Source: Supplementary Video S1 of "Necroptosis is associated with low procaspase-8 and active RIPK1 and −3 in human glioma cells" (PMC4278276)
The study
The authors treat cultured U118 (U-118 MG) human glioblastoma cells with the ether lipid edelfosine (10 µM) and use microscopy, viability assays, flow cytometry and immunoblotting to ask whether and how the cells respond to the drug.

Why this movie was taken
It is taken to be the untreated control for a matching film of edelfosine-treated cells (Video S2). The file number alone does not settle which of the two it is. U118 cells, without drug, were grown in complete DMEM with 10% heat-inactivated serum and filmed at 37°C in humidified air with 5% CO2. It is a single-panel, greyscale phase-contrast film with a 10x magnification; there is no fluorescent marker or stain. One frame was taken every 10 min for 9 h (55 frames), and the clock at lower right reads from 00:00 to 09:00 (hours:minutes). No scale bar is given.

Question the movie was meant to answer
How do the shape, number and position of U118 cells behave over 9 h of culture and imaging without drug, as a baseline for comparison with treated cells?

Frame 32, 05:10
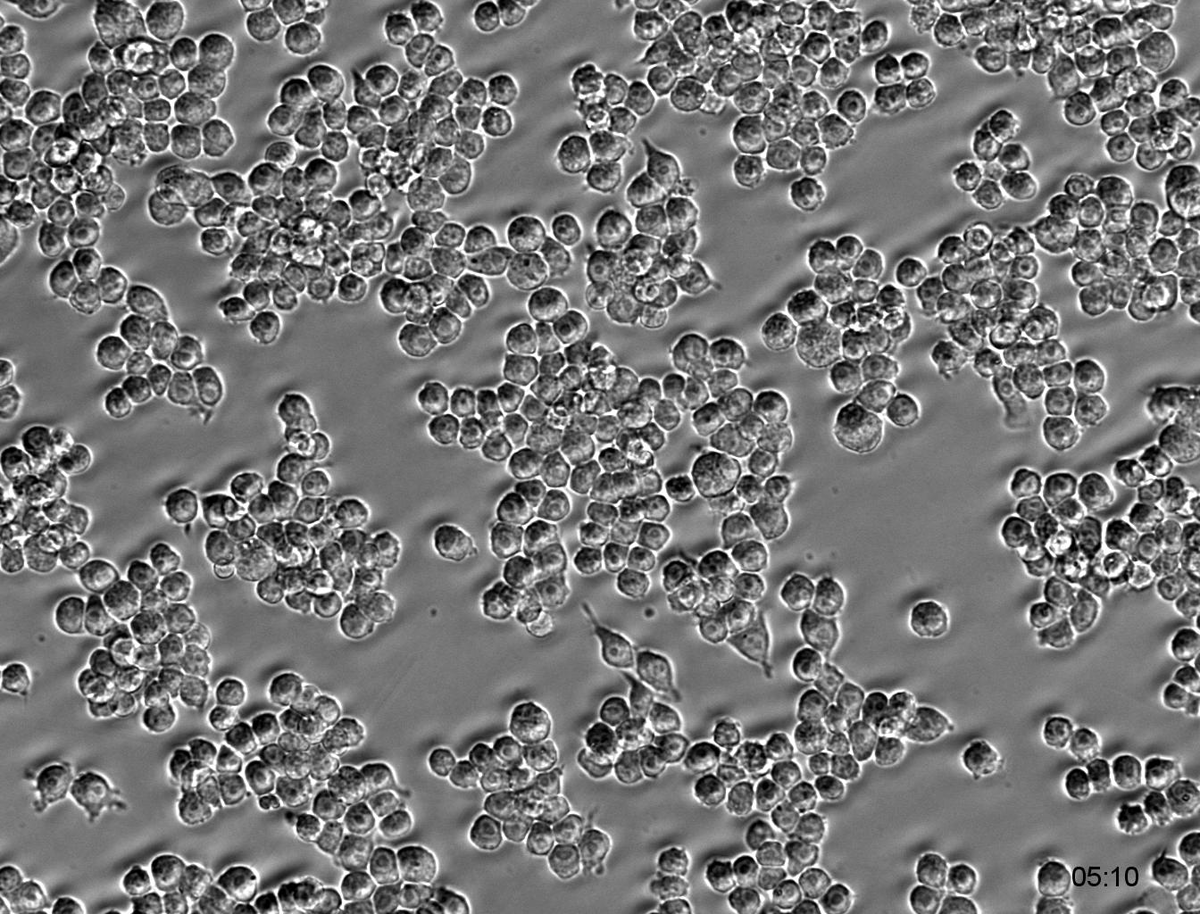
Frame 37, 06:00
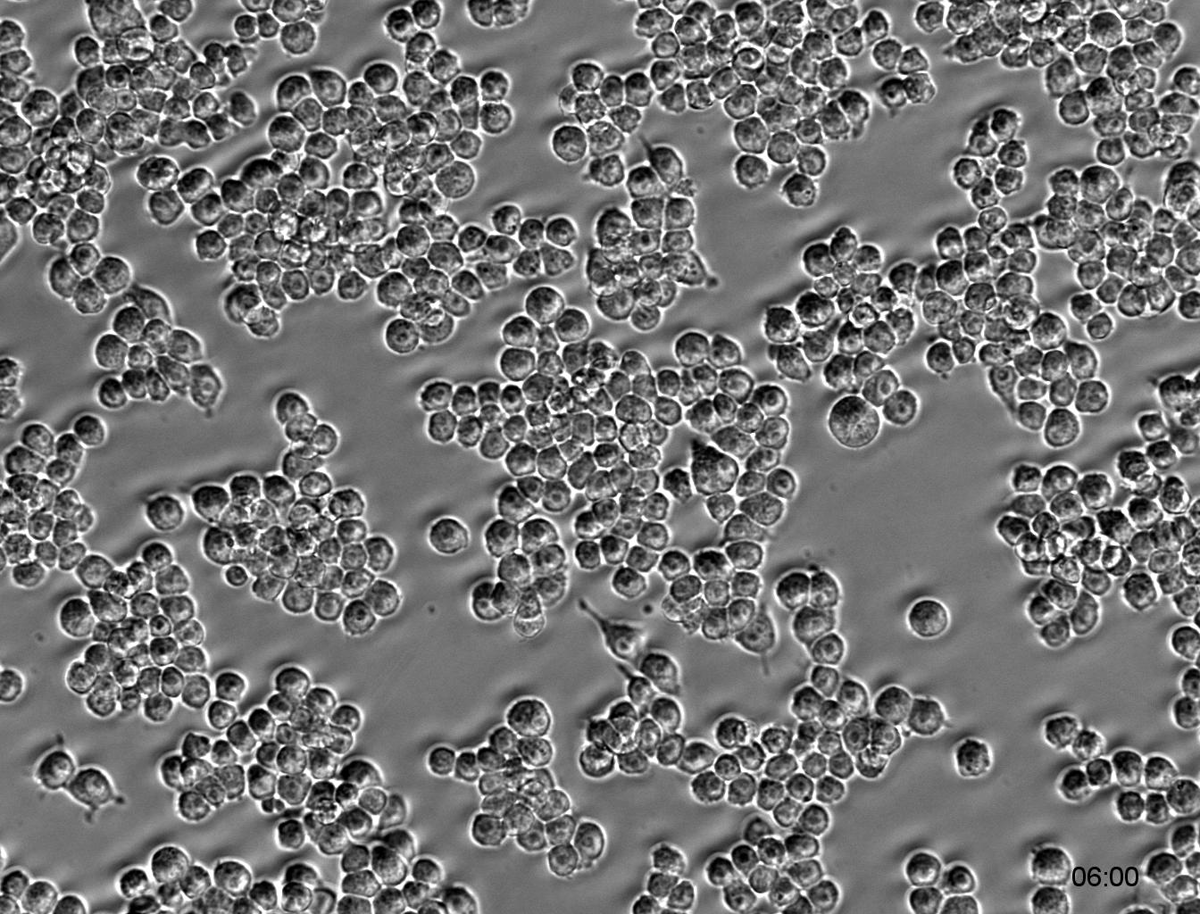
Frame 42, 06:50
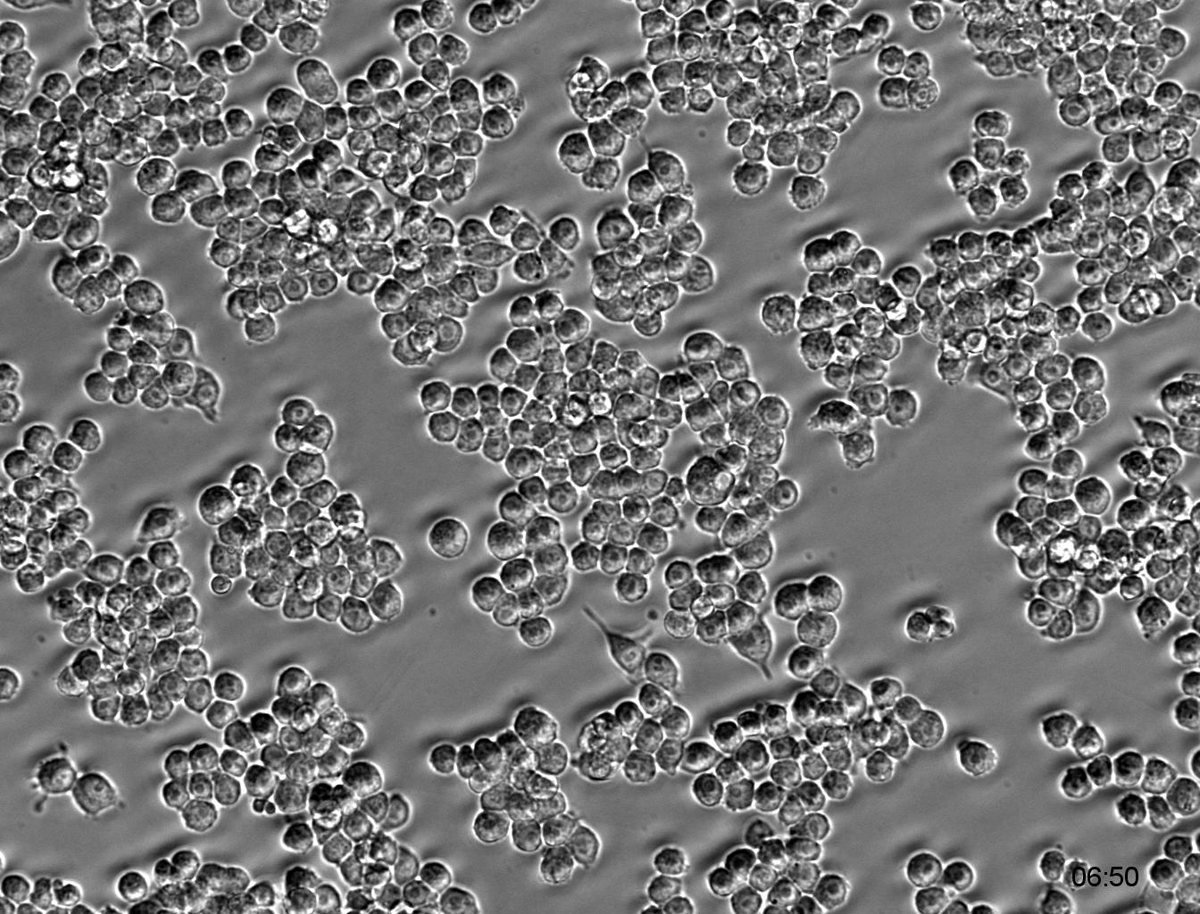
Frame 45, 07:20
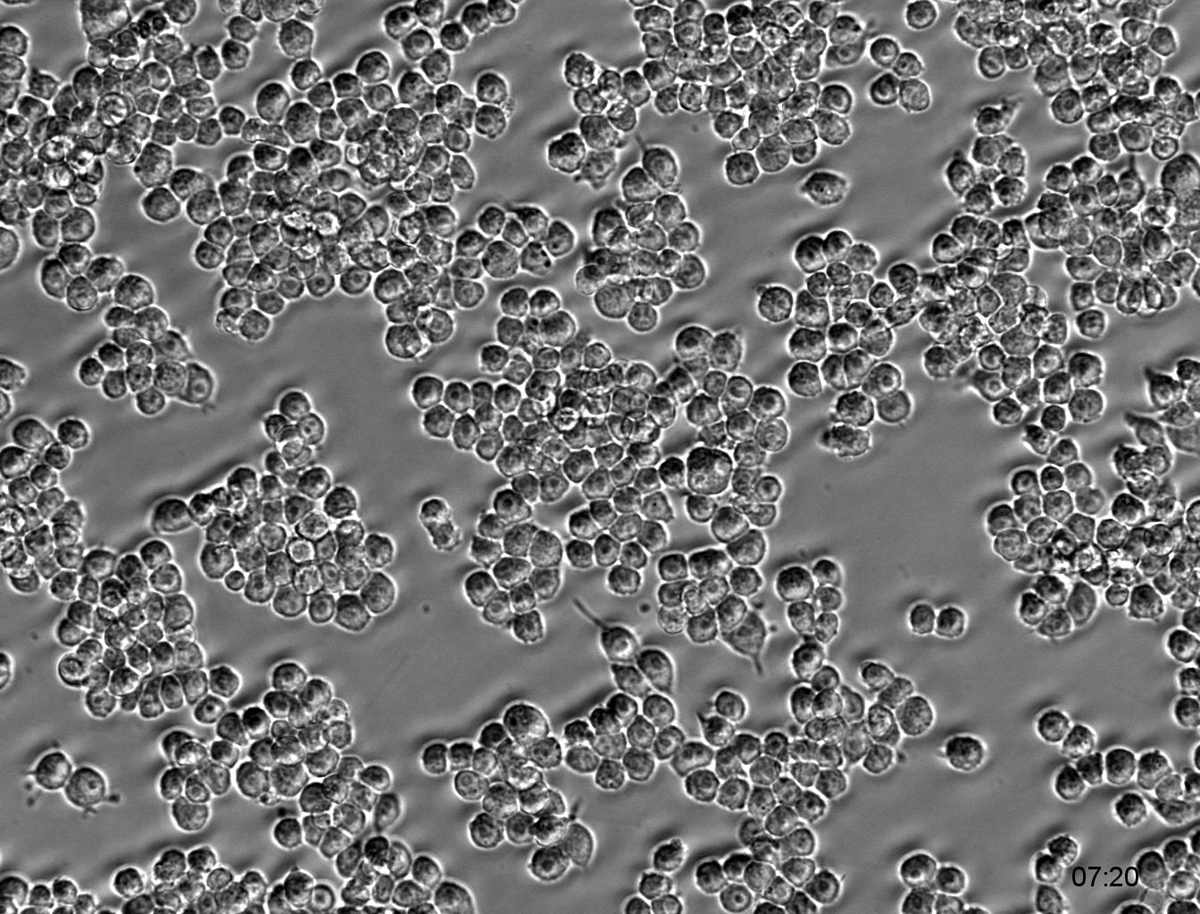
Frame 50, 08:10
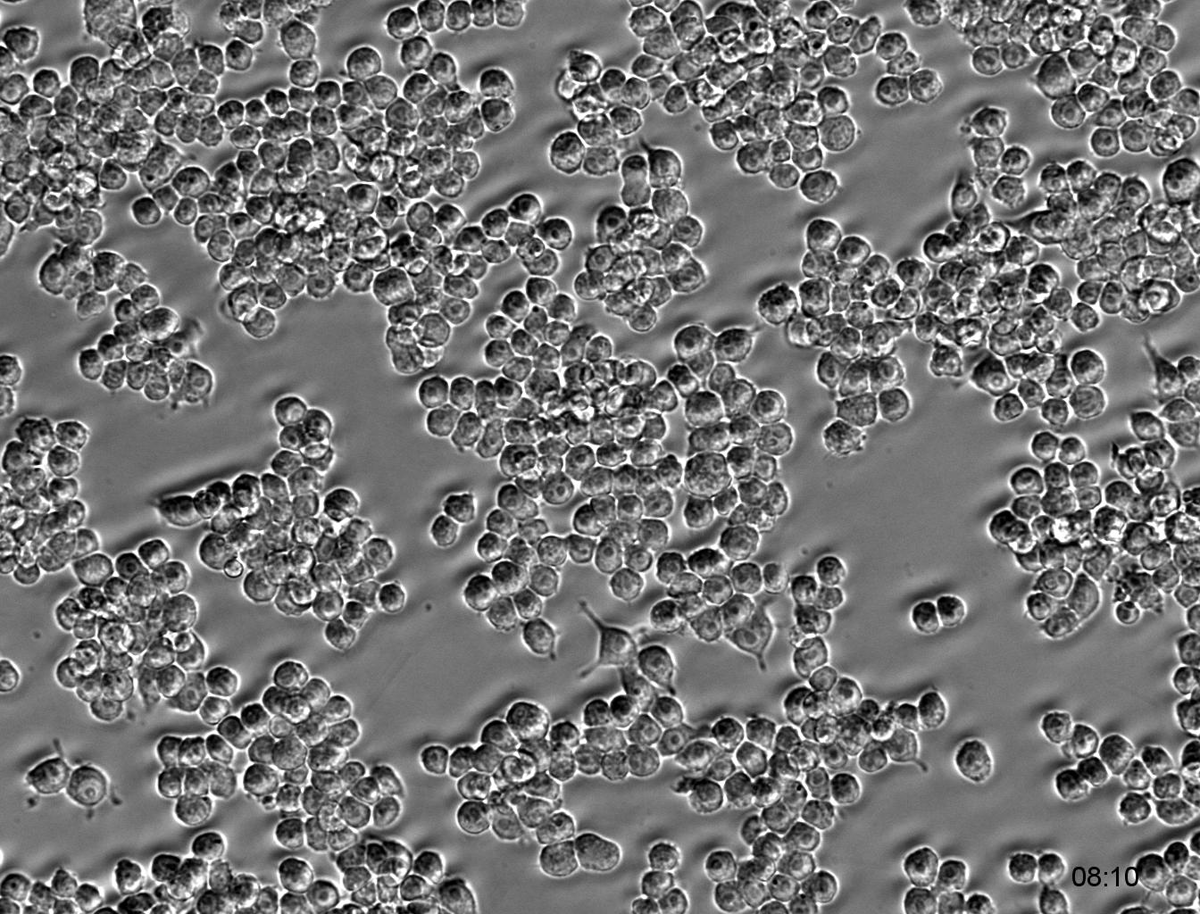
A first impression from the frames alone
A giant cell appears to divide three ways, then only two products can be told apart. Seen: the cell is one large round body at 06:10, bulges into lobes at 06:20 and is recorded as three bodies at 06:30. It is irregular at 06:40-06:50, and only two bodies can be told apart from about 07:00. Established: extra spindle poles in polyploid tumour cells can give multipolar divisions, and incomplete cytokinesis can let products merge again. Inference: this may be a tripolar division followed by fusion of two products, giving unequal and possibly aneuploid daughters in the undrugged culture. One product lying under another, or a large bleb mistaken for a daughter, is also possible.

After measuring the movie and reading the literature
Giant glioma cell splits in three, two rejoin
In an untreated glioma culture, one giant cell (1 of 3 giant divisions looked at) split into three unequal bodies, and within about 20-40 minutes the two smaller ones probably merged again, leaving two daughters.

What cannot be tested comes first: there is no chromosome, spindle or membrane marker, so a tripolar spindle, aneuploid daughters and true cell fusion are inference. There is one event.

It sits in the untreated film, which the supplement names as the control; the other film shows drug-induced bursting. The cell at the tip of the clump has 2.3 times the volume of one isolated ordinary cell about to divide. Earlier frames show two or more nucleus-like outlines, which vanish as it rounds up at about frame 33. A binucleate, polyploid cell entering mitosis is likely but not shown.

At 06:20 the outline has three lobes at once; at 06:30 there are three separate-looking round bodies of about 7,700, 14,500 and 25,000 px^3. Together they retain 0.71 of the mother, just as an ordinary division does (0.72). At 06:40 the two smaller ones form one irregular mass, and from about 07:00 there are two bodies. The upper one then measures 22,800-28,800 px^3, near or above the two small products together (22,200) and 1.6-2.0 times the larger alone; ordinary daughters grow by only 10-18%. Rejoining explains this best.

Several measurements go the other way. Later the two bodies hold 0.65-0.74 of the mother, against 0.79-0.81 for the ordinary pair, a gap about the size of the smallest product, which might be hidden. The lower body shrank. The smallest product has the least certain outline and is smaller than an ordinary daughter. And temporary false lobes appear in two of three comparison divisions, though not as three separate round bodies. I put three-way cleavage at 0.8 and the whole account at about 0.55.

Of three giant divisions examined in this clump, only this one was three-way; the others, at frames 22-25 and 35-36, ended as two. Another giant did not divide. This is no rule for giant cells. The drug film cannot test it.

The source paper does not report it in the passages read or in Figs 1-5, 7, 8 and S1. The biology is known: PMC4891019 describes division into three followed by fusion to two, in fibre-treated cells, and PMC2719800 reports cytokinesis failure in 40-67% of multipolar divisions in untreated colorectal lines. What is left is one probable, spontaneous example in a glioma line: low novelty.

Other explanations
(1) Two-way division plus a large transient bleb (about 0.17). For: false third lobes occur in 2 of 3 comparison divisions: the isolated ordinary cell at frames 42-43 and a giant at x 815, y 315, frame 24, where a tail and extra lobe resolve to two bodies by frame 25; and the smallest body, 7,700 px^3, is smaller than an ordinary daughter (9,600-11,100). Against: here three separate round bodies follow a three-lobed furrowing stage, before the ruffling phase. (2) Three lasting daughters, the smallest slipping under or into the clump (about 0.25). For: single focal plane, crowding, and the later volume shortfall about equal to the smallest product. Against: no body is seen leaving, and the right product alone would have to enlarge 1.6-2.0 times. (3) A neighbour miscounted as a product (about 0.02): neighbours stay identifiable. (4) Frame or drift artefact: excluded.

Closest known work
Nearest, opened: PMC4891019 (passages read), time-lapse of chrysotile-treated RPE-1 and LC-HK2 lung cells: multinucleated cells divide in 2-4, often followed by fusion, including 'cell division in three cells followed by cell fusion generating two daughter cells'. Same sequence; differs in cell type and in being fibre-induced. PMC2719800 (passages read): untreated colorectal cancer lines; 40-67% of cells with multipolar segregation failed cytokinesis. PMC13325660 (passages read): spontaneous tripolar mitosis at about 1-2% in MCF10A with cytokinesis failure during or after it. PMC6721694 (passages read): polyploid MGC-803 and MCF-7 cells and multipolar division, heat stress. PMC3208627 (passages read): p53-defective tetraploid cells divide multipolarly. PMC2289843 (passages read): unequal chromosome segregation in multipolar cancer mitoses. PMC3071733 not opened. Left as new: only one probable example in undrugged U118 glioma cells; searches found no such report in this line, but were few and limited to open papers.

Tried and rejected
An automatic large-circle search gave hundreds of hits and missed this giant at frame 38; not used as a count. My first volume match (small products 25,700, equal to the upper body) was partly luck: with perturbed outlines the sum is 22,200, so the match is approximate. My earlier idea that the smallest body is as large as an ordinary daughter was dropped. Outlines at frames 42-43 cut off ruffled margins and are not used. Nuclei in the final upper cell could not be counted.

